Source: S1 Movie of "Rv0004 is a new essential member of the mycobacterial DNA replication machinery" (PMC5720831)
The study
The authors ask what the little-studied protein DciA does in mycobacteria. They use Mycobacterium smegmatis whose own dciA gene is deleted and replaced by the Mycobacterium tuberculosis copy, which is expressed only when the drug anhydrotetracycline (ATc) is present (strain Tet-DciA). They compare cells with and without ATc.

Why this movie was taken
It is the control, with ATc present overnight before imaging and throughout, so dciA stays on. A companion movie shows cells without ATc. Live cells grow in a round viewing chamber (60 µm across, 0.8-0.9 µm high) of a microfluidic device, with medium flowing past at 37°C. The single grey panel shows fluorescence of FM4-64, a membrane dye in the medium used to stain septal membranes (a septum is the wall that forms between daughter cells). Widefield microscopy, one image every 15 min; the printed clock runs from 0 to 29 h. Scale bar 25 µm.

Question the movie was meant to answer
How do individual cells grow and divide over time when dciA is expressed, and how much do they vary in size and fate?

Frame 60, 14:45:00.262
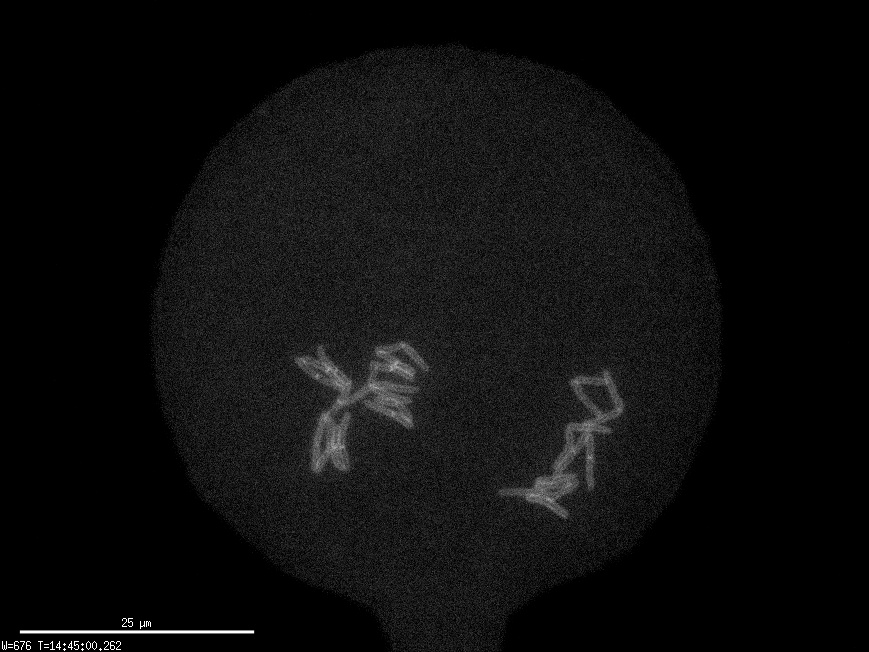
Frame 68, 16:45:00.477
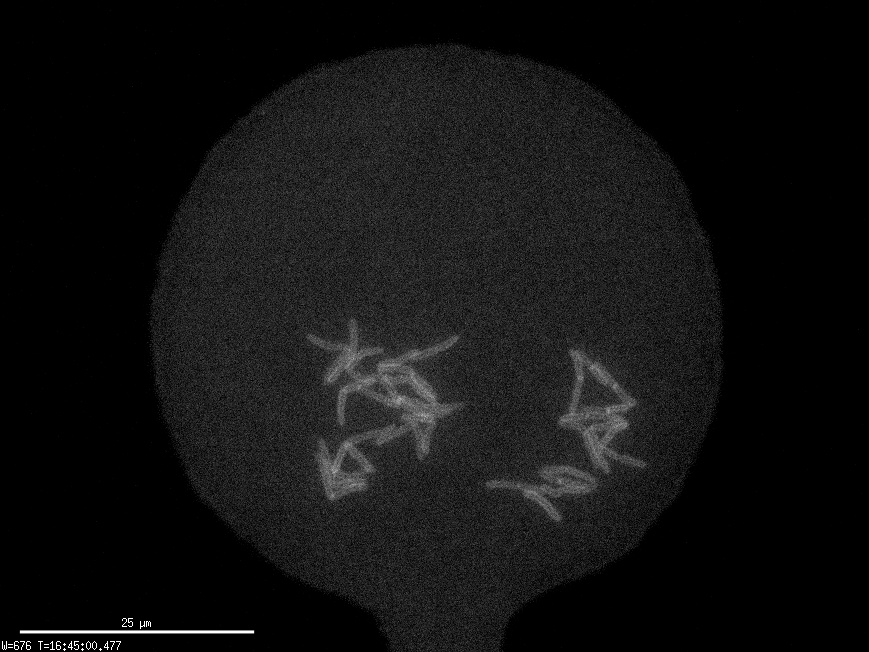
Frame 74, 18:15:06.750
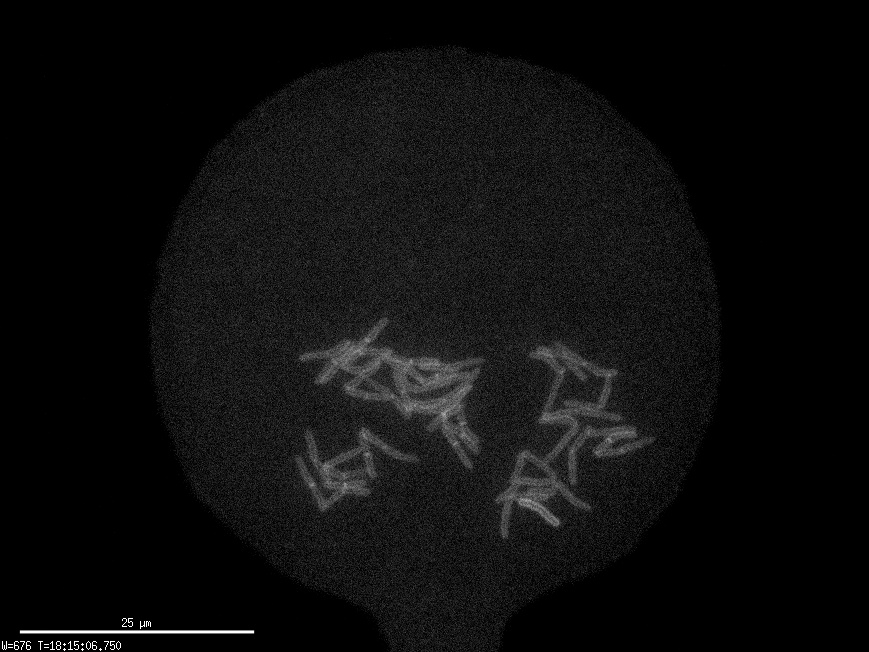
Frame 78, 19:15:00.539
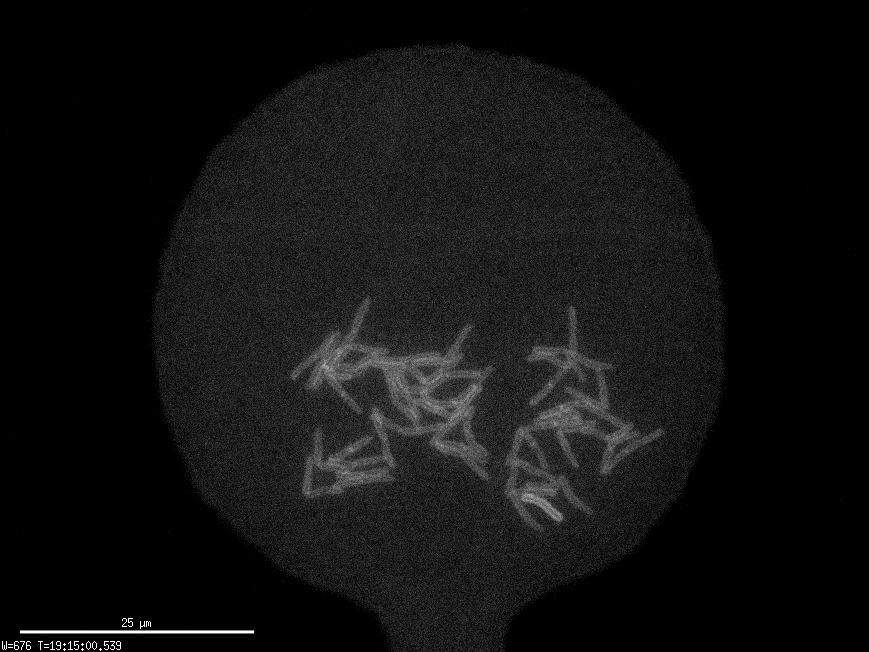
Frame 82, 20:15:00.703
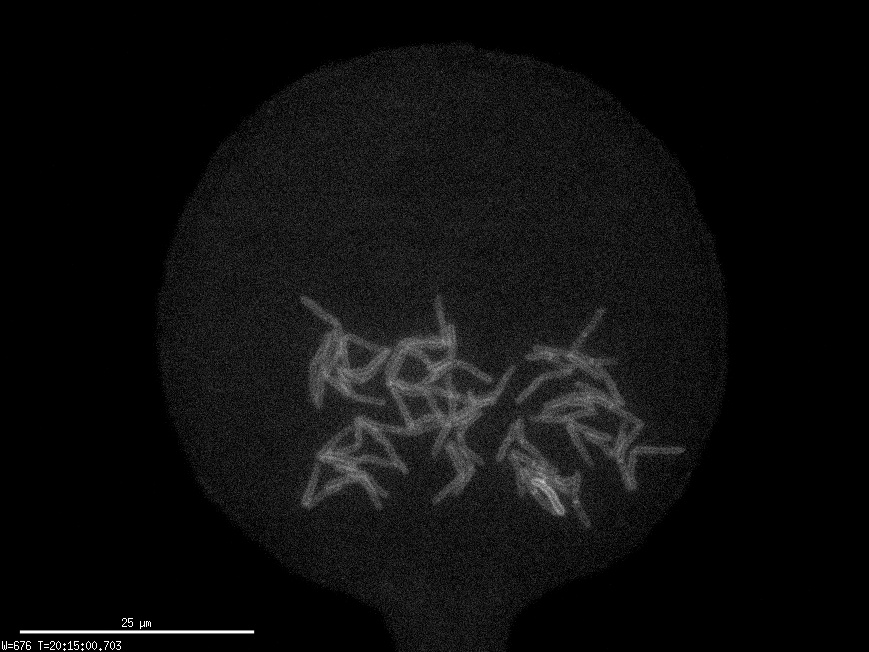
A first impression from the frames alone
One cell stops elongating hours before its FM4-64 staining rises, although dciA is induced. Frames: the rod is about 4.8 µm near 14:00 and about 4.9 µm at 29:00, while the colony doubles about every 4.2 h. It looks ordinary at first and stands out only from about 17:15. Knowledge: FM4-64 marks membrane it can reach, and mycobacterial envelopes normally limit access. Inference: growth arrest came first and the envelope change followed, which argues against sudden envelope rupture as the cause of arrest. It resembles the bright cells in the ATc-free companion movie, so it may be a cell that had too little DciA or a stalled chromosome. It could also be dormant or slowly dying for an unrelated reason. The background does not mention such cells in the control.

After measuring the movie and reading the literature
A bacterium stops growing before it brightens
In a healthy control colony of M. smegmatis, one cell stopped lengthening, never divided again, and only later slowly took up more membrane dye: the order is clear for this one cell, but the size of the delay (at least about 1 hour, probably 5-6) depends on how far back it can be traced.

The movie shows M. smegmatis supplied with DciA, growing from two founders to roughly 300 cells. One curved rod drops out. The first reader was right about its order of events, but both dates need moving and the finding rests on one cell.

No viability dye, DNA marker, DciA reporter or wild-type movie is available, so neither the cause of the arrest nor death itself could be tested.

From frame 50 the rod can be followed in every frame. It measures 4.9-5.6 µm in frames 50-72 and about 5.25 µm in frames 101-117, with no division, while colony area rises 13.8-fold. Traced back, apparently the same rod grew from 3.4 µm at 05:45 to 4.9 µm at 07:45 and then almost stopped. One pole is partly hidden in that stretch, and residual growth of about 0.3 µm cannot be excluded, either there or later.

The reader placed the staining rise at 17:15. Against isolated neighbours in the same frames the rod is ordinary until 13:45, about 1.2 times brighter at 14:00, and clearly brighter afterwards. The first step is small, and the later ratios are inflated because the neighbours dimmed, but the rod's own signal eventually nearly triples. Arrest therefore came first by at least about 1 h on the secure track, and by 5-6 h if the back-trace is right. Dated as the reader did it, with arrest only from 14:00, the order would not have been established.

Does it repeat? The companion movie without ATc ends with about nine bright objects. Of four cells measured, none clearly shows the lag. One segment grew until its cell stained abruptly and shortened about 8%. In a pair, brightening began as or before elongation ended. One short rod stayed flat while brightening, but its earlier length could not be measured. The count is 1 of 5 measured bright cells, with one unresolved and three against a general rule.

For this rod, sudden rupture is an unlikely cause of arrest. Low DciA is untested: depleted cells are longer on average, but small ones also occur and die. Light, solvent or dye stress is equally open.

The paper already names this state: dead cells stop elongating and take up more FM4-64, more often on depletion than in controls. It calls the rise rapid. S3 Fig, the live-imaging analysis, plots only lengths. Separation of arrest from permeability is known from propidium iodide work. What is left as new is one timed control cell in which dye brightness lags arrest and rises gradually.

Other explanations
1. Sudden envelope rupture caused the arrest. Against, in this cell: normal staining for about 1-1.5 h after growth had stopped on the secure track, then a gradual rise. It does fit another cell: in S2, one tip-to-septum segment grew 9.6 to 10.8 µm (frames 104-111), then went from 47 to 206 grey levels in three frames and shortened about 8%. About 10% for the control rod.

2. Too little DciA or a stalled chromosome. Untested, no reporter. Depleted cells are on average longer at birth and division (4.7 and 8.9 µm against 3.0 and 5.7 µm), while this rod stopped at about 5 µm; but the paper also reports unusually small depleted cells that die, so size does not exclude it. About 15%.

3. Living, non-growing cell with an altered envelope. Not excluded; about 25%.

4. Tracking error. Excluded from frame 50; about 20-25% that the back-trace of frames 24-49 switches cells. A division there should have shortened the visible free end, and no septum or shortening is seen.

5. Medium, focus or display change. Same-frame neighbours argue against it. Neighbour dimming explains part of the ratio in frames 62-76 but not the absolute rise to 144.

6. Light, DMSO or dye toxicity as trigger. The methods state 2% DMSO, 0.0625 mg/ml FM4-64 and imaging every 15 min. Untested; about 25% as a contributor.

Rivals 2 and 6 concern the trigger and can combine with the best reading.

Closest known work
Nearest: PMC5720831 (source, opened). Same strain, device and cell state: arrest of elongation plus FM4-64 uptake, called death, more common on depletion than in controls. It calls the dye rise rapid and gives no order or lag in the passages read. Left as new: the timing in one control cell, in which the dye rise follows arrest and is gradual.

PMC5007472 (opened, passages): propidium iodide perfusion of Corynebacterium glutamicum; growth arrest is not a specific sign of death because some cells stay unstained after growth halts; rare spontaneous death (<0.01%). Same separation of arrest from permeability; different organism, dye and antibiotics.

PMC5589797 (opened, passages): isoniazid-treated M. smegmatis contain intact non-growing cells, PI-negative and PI-positive. Same organism; drug-treated, end-point staining.

PMC8433163 (opened, passages): untreated M. smegmatis on chip, minimal death by PI over 16 h; no arrest-to-staining interval in those passages.

PMC6761567 (opened, passages): M. smegmatis stops growing soon after nalidixic acid; drug-induced.

PMC5506092 and PMC7647400 (opened, passages): nothing relevant found with the search words.

PMC6978421 (abstract only): lag before new-pole growth within a cycle; an abstract-level lead.

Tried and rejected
Dating the stain rise by the colony median was rejected as the main measure (it includes overlaps and falls late); isolated neighbours were used, with their own dimming as a limit. Automatic lengths in frames 72-84 merged with neighbours (5.5-7.7 µm) and were discarded. A first crop missed the cell. A 7% late shortening (frames 90-92 against 101-117) is noted but not claimed, because frames 93-97 overlap neighbours.

Withdrawn after rechecking a check: the statement that the S2 pair stopped 0.5-1 h before brightening. The long member reached 10.28 µm at frame 62 and was already brightening by frames 63-64, later reading 11.0 µm; the short member read 4.0 to 5.3 µm throughout its brightening, though bloom may exaggerate this. Neither supports a lag. Also withdrawn: sorting the cells into two routes. Literature searches gave no direct timing match.

